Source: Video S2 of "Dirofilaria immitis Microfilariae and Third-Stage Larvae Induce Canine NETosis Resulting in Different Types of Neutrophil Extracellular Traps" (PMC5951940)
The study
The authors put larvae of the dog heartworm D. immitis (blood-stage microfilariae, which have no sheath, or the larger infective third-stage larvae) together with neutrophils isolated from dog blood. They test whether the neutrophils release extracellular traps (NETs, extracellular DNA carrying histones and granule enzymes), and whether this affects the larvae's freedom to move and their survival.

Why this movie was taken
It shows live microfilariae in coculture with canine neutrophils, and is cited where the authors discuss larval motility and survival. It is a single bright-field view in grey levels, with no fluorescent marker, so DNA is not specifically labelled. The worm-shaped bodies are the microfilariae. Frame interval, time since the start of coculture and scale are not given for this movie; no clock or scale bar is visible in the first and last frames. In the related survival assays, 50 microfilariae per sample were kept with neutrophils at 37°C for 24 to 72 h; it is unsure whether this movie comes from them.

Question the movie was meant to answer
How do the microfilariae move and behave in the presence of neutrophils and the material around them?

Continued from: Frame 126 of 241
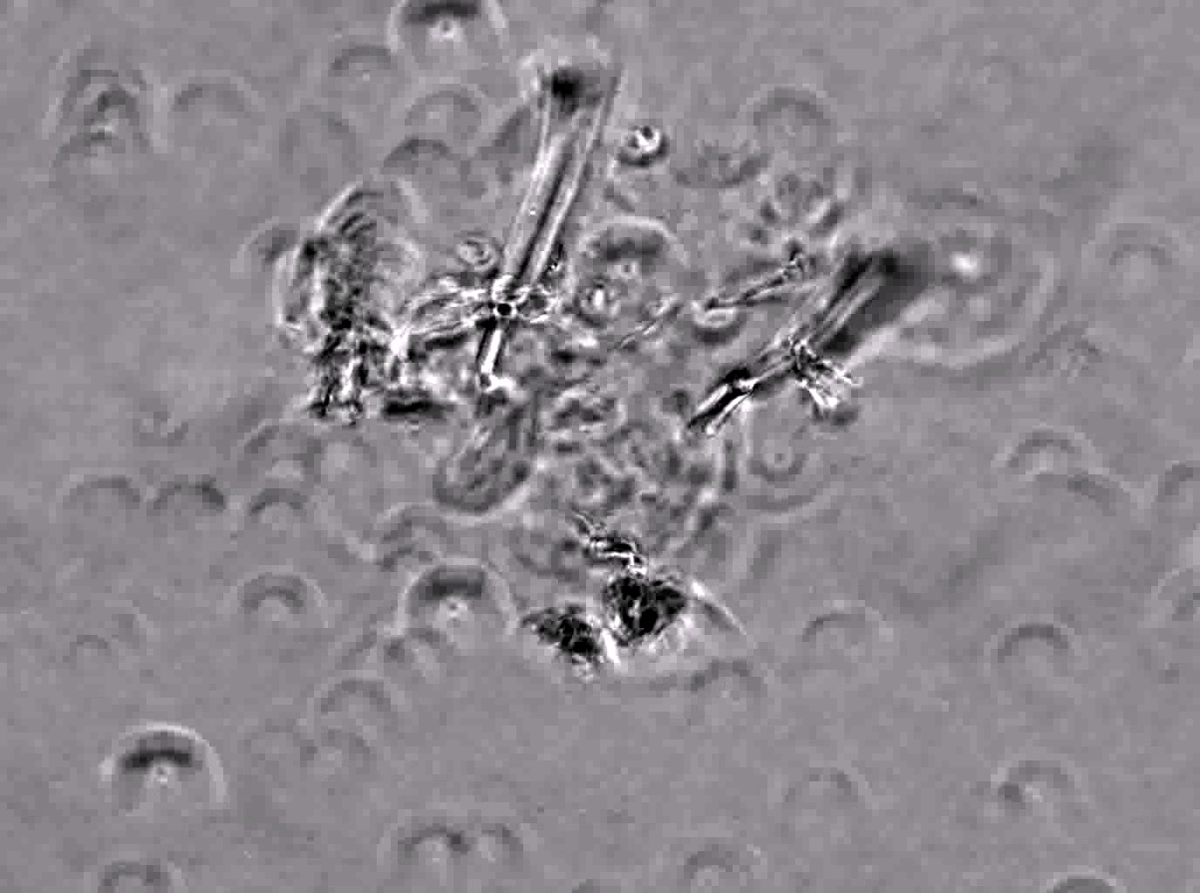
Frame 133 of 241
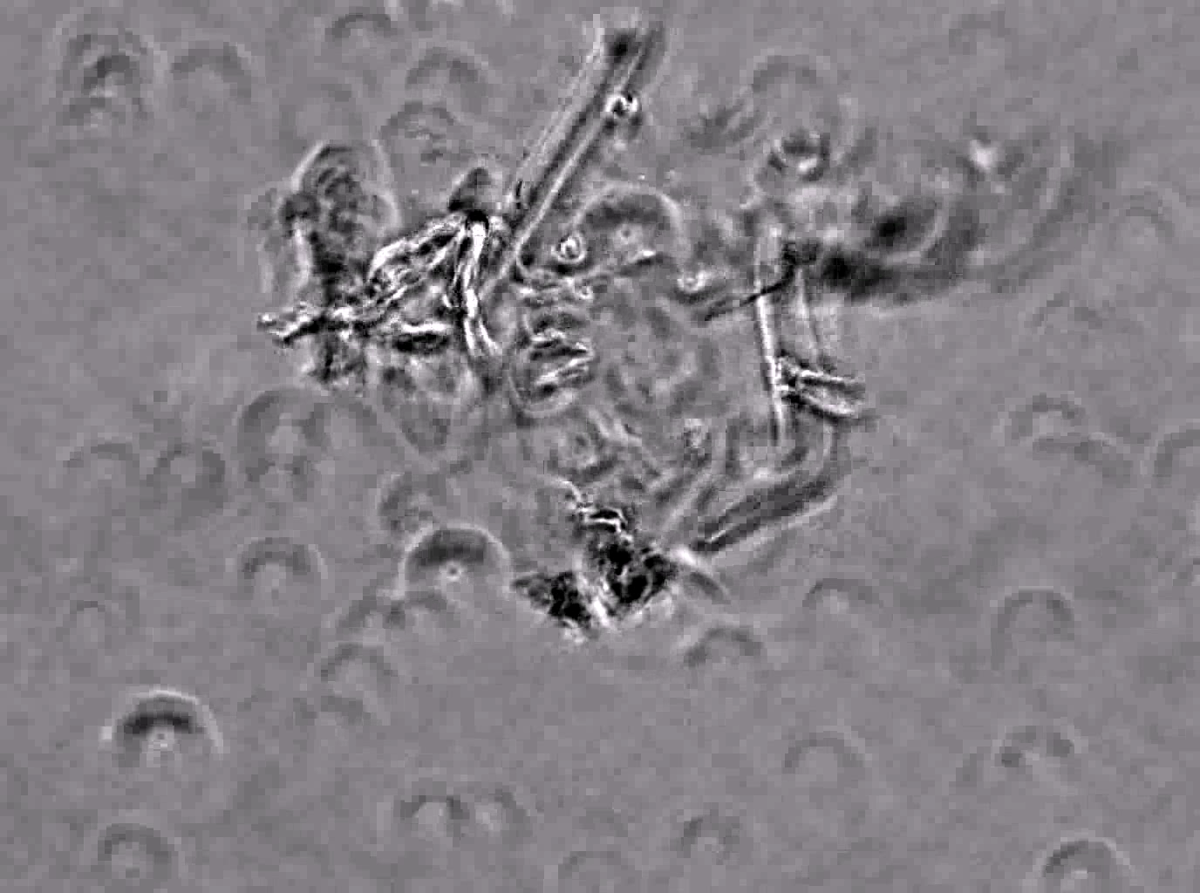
The larva farther from the large cell clump drives one end toward the dark aggregate, and its body appears to slide lengthwise through a soft sleeve. It straightens, lengthens well past the frayed tuft on its flank, then bends sharply below it, with its tip close to the aggregate. The tuft stays against the body as a band across it and moves only a short way along with it, less than the tip advances. A loose, sticky collar would allow this sliding but still drag on each stroke; a fold simply resting on the cuticle could look similar.

The larva beside the clump swings its straight upper part sideways. The strands at its midbody are drawn up into a tent, and the clump's ragged edge swings outward, while cells outside the mass only share the shift of the whole field. That points to pulling through linked material. The knot ends beside the body, so my collar reading for this larva is less secure. NETs remain plausible but unproven.

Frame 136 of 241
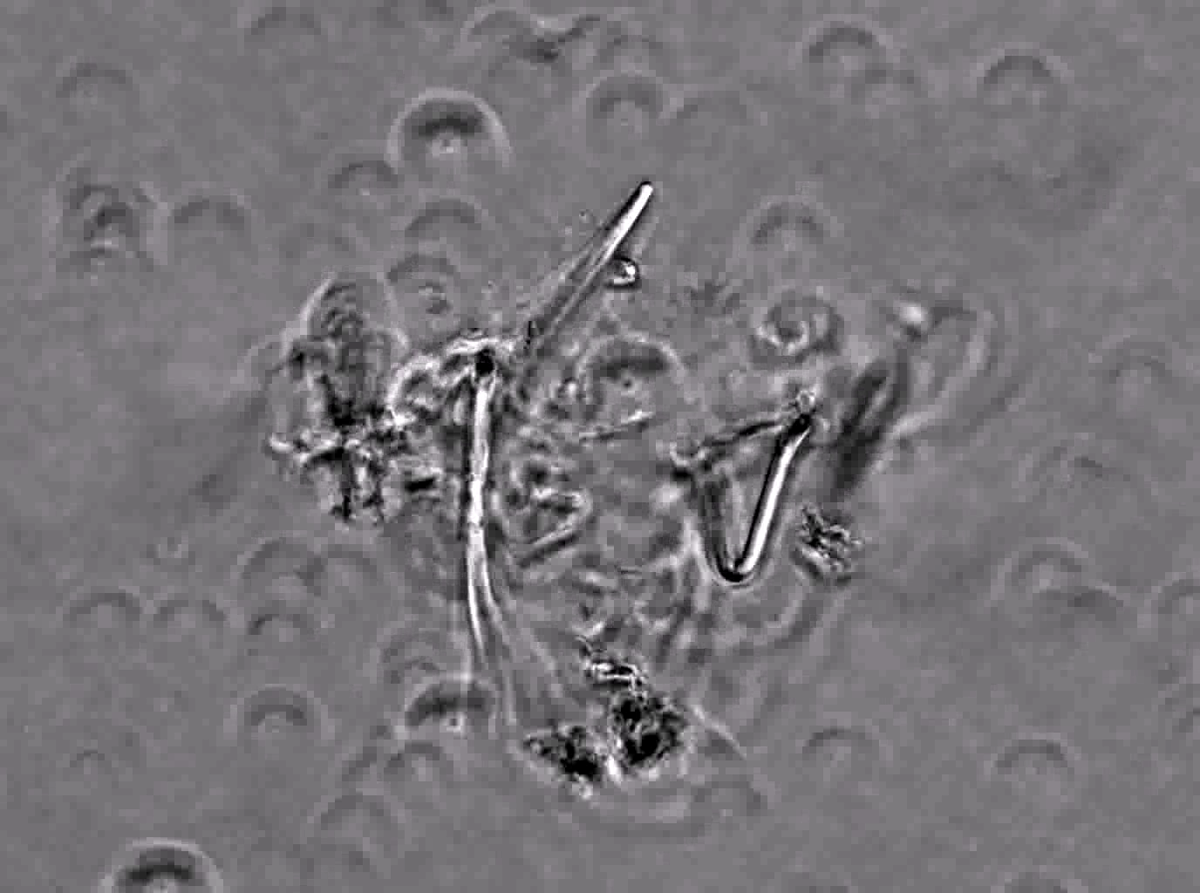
Both larvae remain strongly motile and redeploy their bodies while the network itself hardly changes place, so the hold allows sliding. The larva beside the large cell clump first shows a short, blunt-ended stretch below the knot, then a long, straight stretch reaching toward the dark aggregate, as if it had threaded one end through the knot. Its other end, now fully in view, is slender. Part of the "strand tent" I described was therefore probably this larva's own folded body.

The other larva draws its tip back from the aggregate and doubles into a sharp V, with its fold clear of the frayed tuft. The tuft stays behind, once the shift of the whole field is discounted, which weakens my reading of it as a collar. The V's upper arm still meets the end of a thin strand that has kept its place, so that contact is the better candidate for a pivot. It could also be chance overlap. NETs remain unproven.

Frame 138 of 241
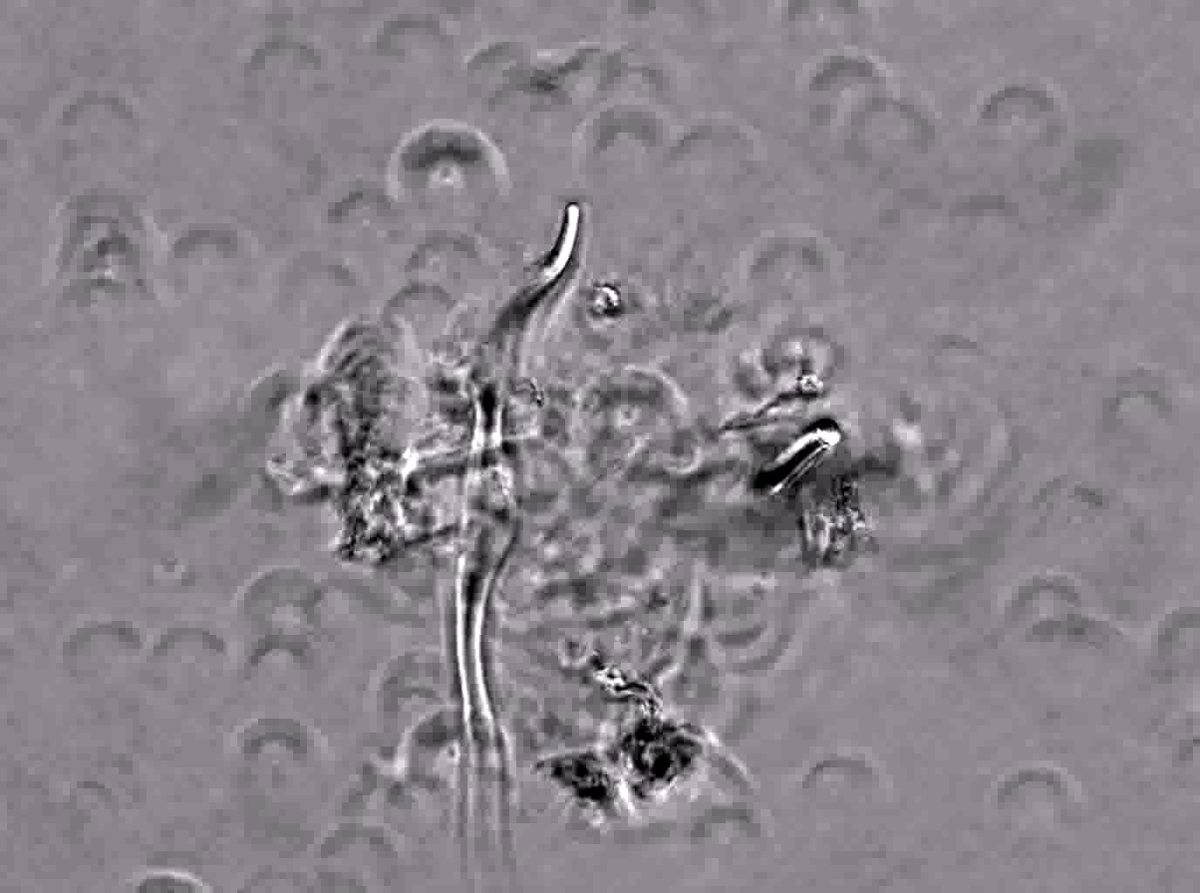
Both microfilariae are still driving strong bends, and their strokes now haul parts of the surrounding network, so it seems soft and linked rather than a rigid trap. Once the shift of the whole field is discounted, the larva beside the large clump reaches farther beyond the strands below, while its part above them bends into an S and shortens slightly. That fits more lengthwise sliding through a loose hold. Strands from the clump now lie across its midbody at two levels, and the clump's ragged lower edge has moved slightly toward it, probably under tension.

The other larva snaps its open V into a tight hairpin facing the opposite way, through opposing muscle contraction. A clear gap now separates it from the thin strand, so the pivot I proposed there was not firm. The strand and frayed tuft shift together relative to the stationary dark aggregate and distant cells, suggesting an elastic link or larva-stirred fluid. NETs remain possible but unlabelled.

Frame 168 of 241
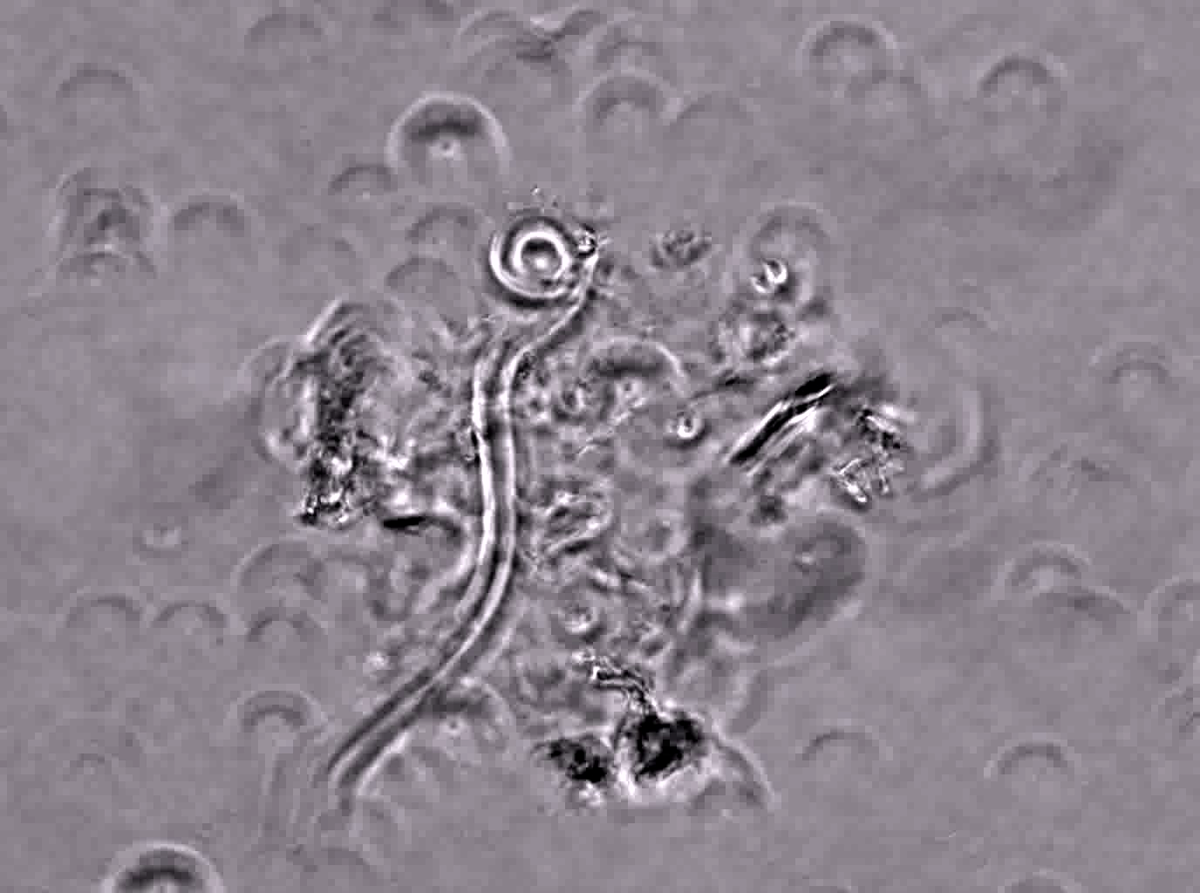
The microfilaria beside the large clump remains vigorously motile without travelling: its muscles reshape the whole body while its midbody stays among the same strands. It throws opposing bends, sweeps its lower end in to the dark aggregate and then away, and winds its upper end from an arch into a tight ring. A small granular body stays close to that end from the arch to the ring, so it may stick to the cuticle or share its web.

The clump's ragged edge swings outward when the midbody bows toward it and partly returns when the body bends away, strengthening the case for elastic coupling. No clear band now crosses this midbody; a strand meets only its flank, so the crossings I described may have been overlap rather than a collar.

The other larva alternates between V-shapes and straight reaches, partly out of focus. Its frayed tuft shifts with a long stroke and partly recoils, fitting a yielding, sticky tether, possibly NETs, though stirred fluid could contribute.

Outside the mass, on a strip that the shifted field has brought into view, a slender worm end flicks in and out several times. Both original larvae are accounted for in the web, so it is probably a third microfilaria, moving without visible attachment.

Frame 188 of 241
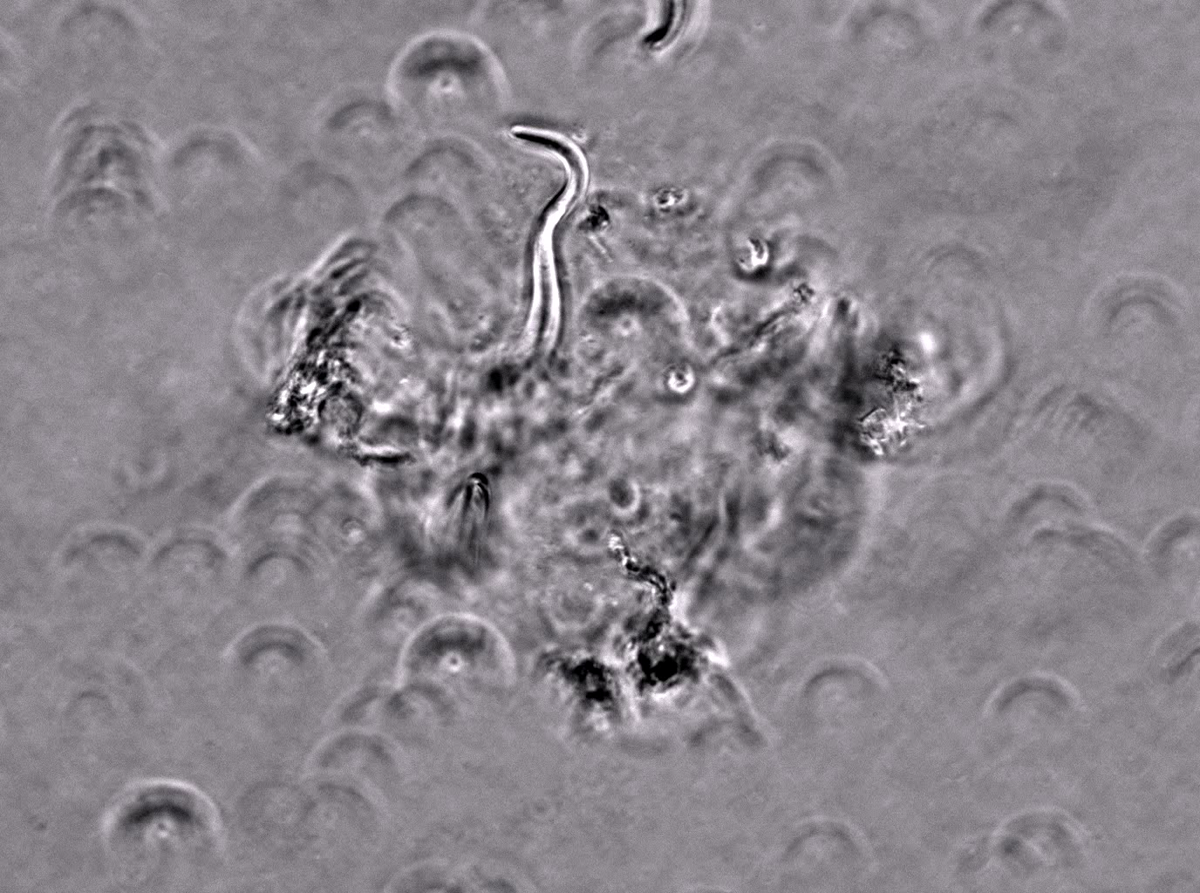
The microfilaria beside the large clump is still forcefully motile, and its body now folds sharply where the clump's strands meet it. It unwinds its ring, extends nearly straight, then hooks and tips steeply out of focus at that level. It straightens once more before finishing with its slender upper end in an S. Repeated bending there fits a local, yielding hold, though a larva can also fold without one. The small granular body rides near this end but the tip repeatedly slides out past it, so it was not firmly stuck to the cuticle.

The other larva reverses its visible tip from toward the dark aggregate to away from it, its remaining body looping out of focus. A dark strand on that aggregate lengthens toward the web's centre in the last step, probably pulled through linked material, possibly NETs; the field and focus also shift then.

The worm end beyond the mass now bends and straightens repeatedly, independently of the other two. Its tip, allowing for the shifting field, works nearer the web, so a third larva is probably approaching or reaching in.

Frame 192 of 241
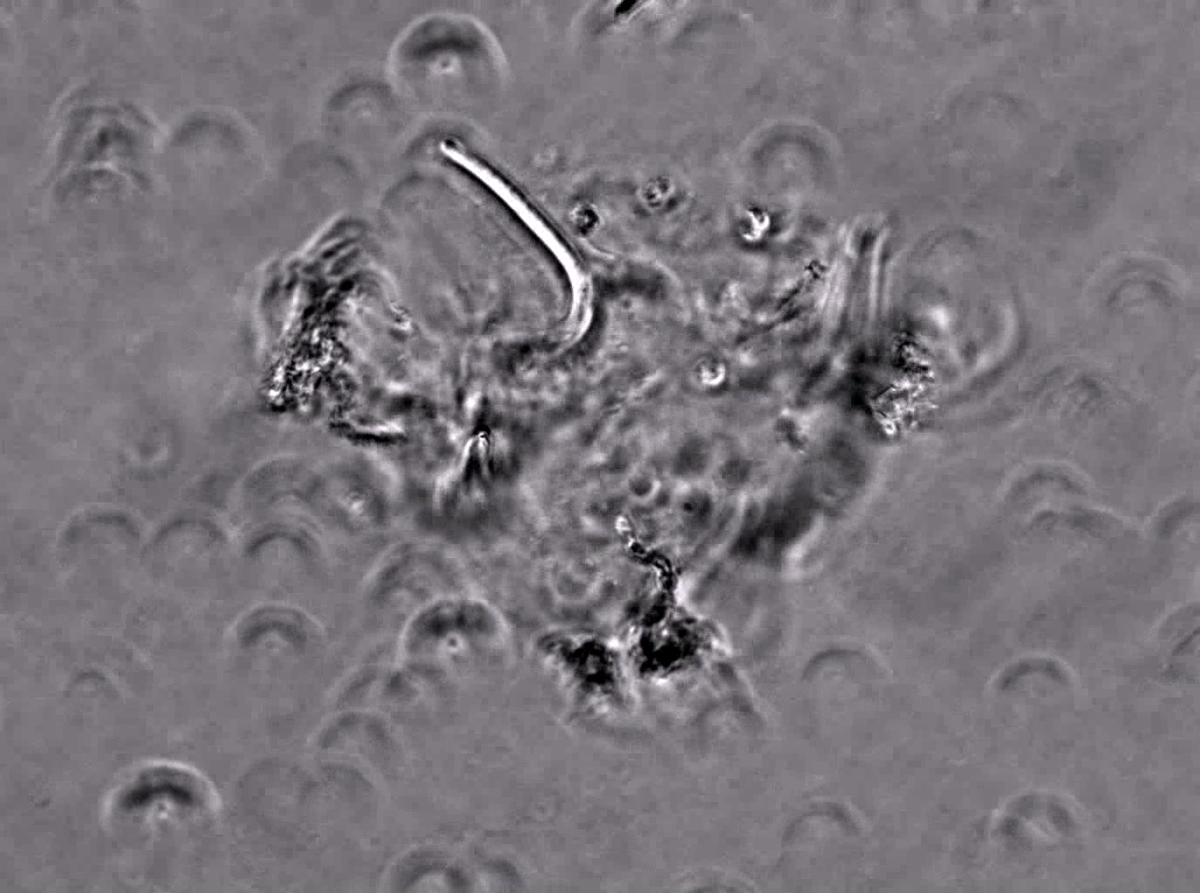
The larva beside the large clump remains strongly motile, converting its S-curve into an arch and then a straight reach toward the clump, with a sharp bend left where the body enters the web. Muscle on one side probably contracts near that level while the free end straightens. The body at the bend shifts away from the clump as the tip swings toward it, so the hold there yields. A small fold below the web, possibly the same larva's other part, also moves inward.

Two granular cells near the upper body shift with its stroke relative to cells outside, but another, deeper in the web, moves the opposite way, toward the second larva. That larva, out of focus, changes from a loop to straighter stretches, so each may be pulling its own part of the network or stirring fluid.

The dark aggregate's strand neither recoils nor clearly lengthens further, so the evidence for elastic pull there is weaker. The worm segment beyond the mass bends separately, supporting a third larva. NETs remain unproven.

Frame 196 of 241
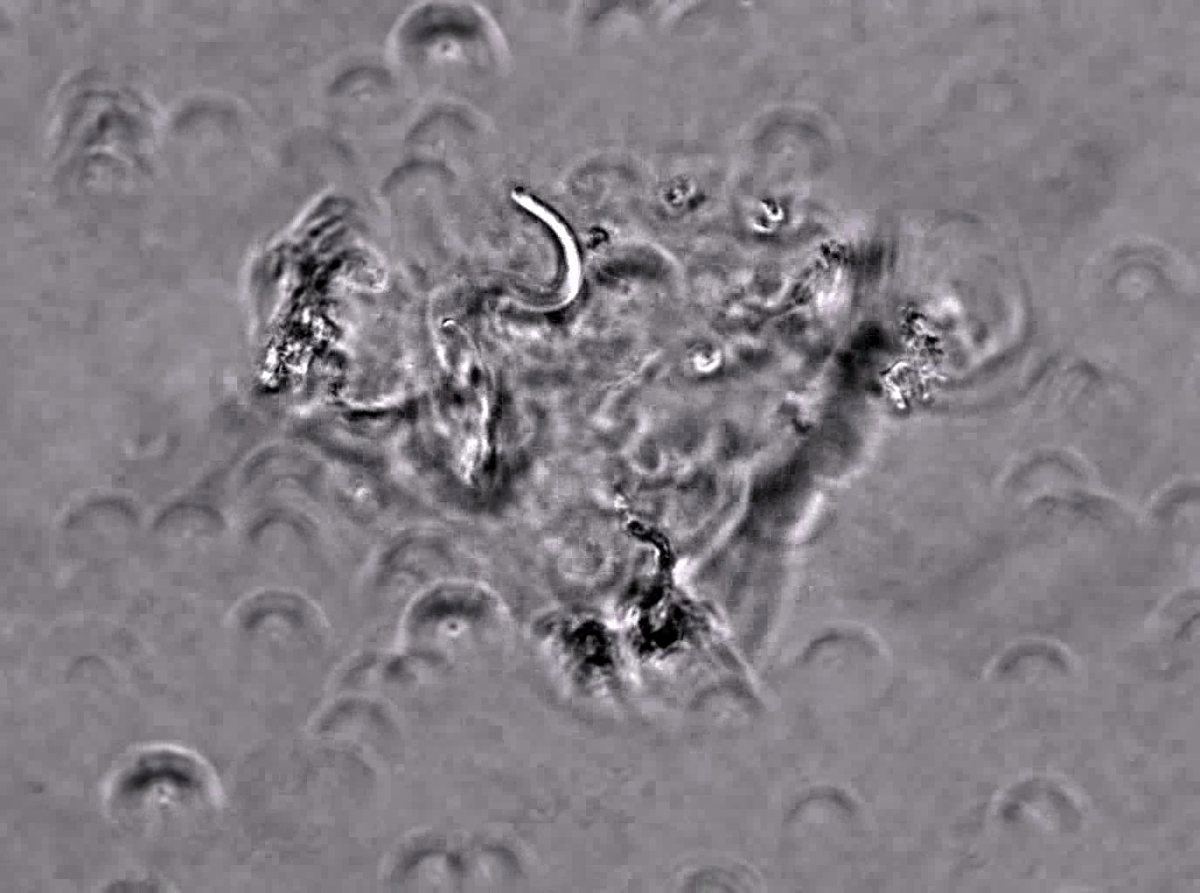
The larva beside the large clump is still strongly motile, pulling its reach back into the web rather than breaking out. Its free upper end curls away from the clump and visibly shortens while the bend keeps nearly its place, and more blurred body appears beyond the bend, toward the clump. That fits body length sliding around a yielding hold, though tilting out of focus also shortens the visible part.

The small fold below the web rises slowly, then in the last step opens into a long, narrow loop reaching toward that body. This supports its being part of the same larva. The strand at the clump's base lengthens toward the loop, and granular cells above the web shift away from the clump relative to cells outside; probably the stroke pulls linked material, although stirred fluid could help.

The second larva, out of focus, stretches into a longer, straighter band past the dark aggregate. The aggregate and its strand barely move, so coupling is uneven. NETs remain plausible but unproven.

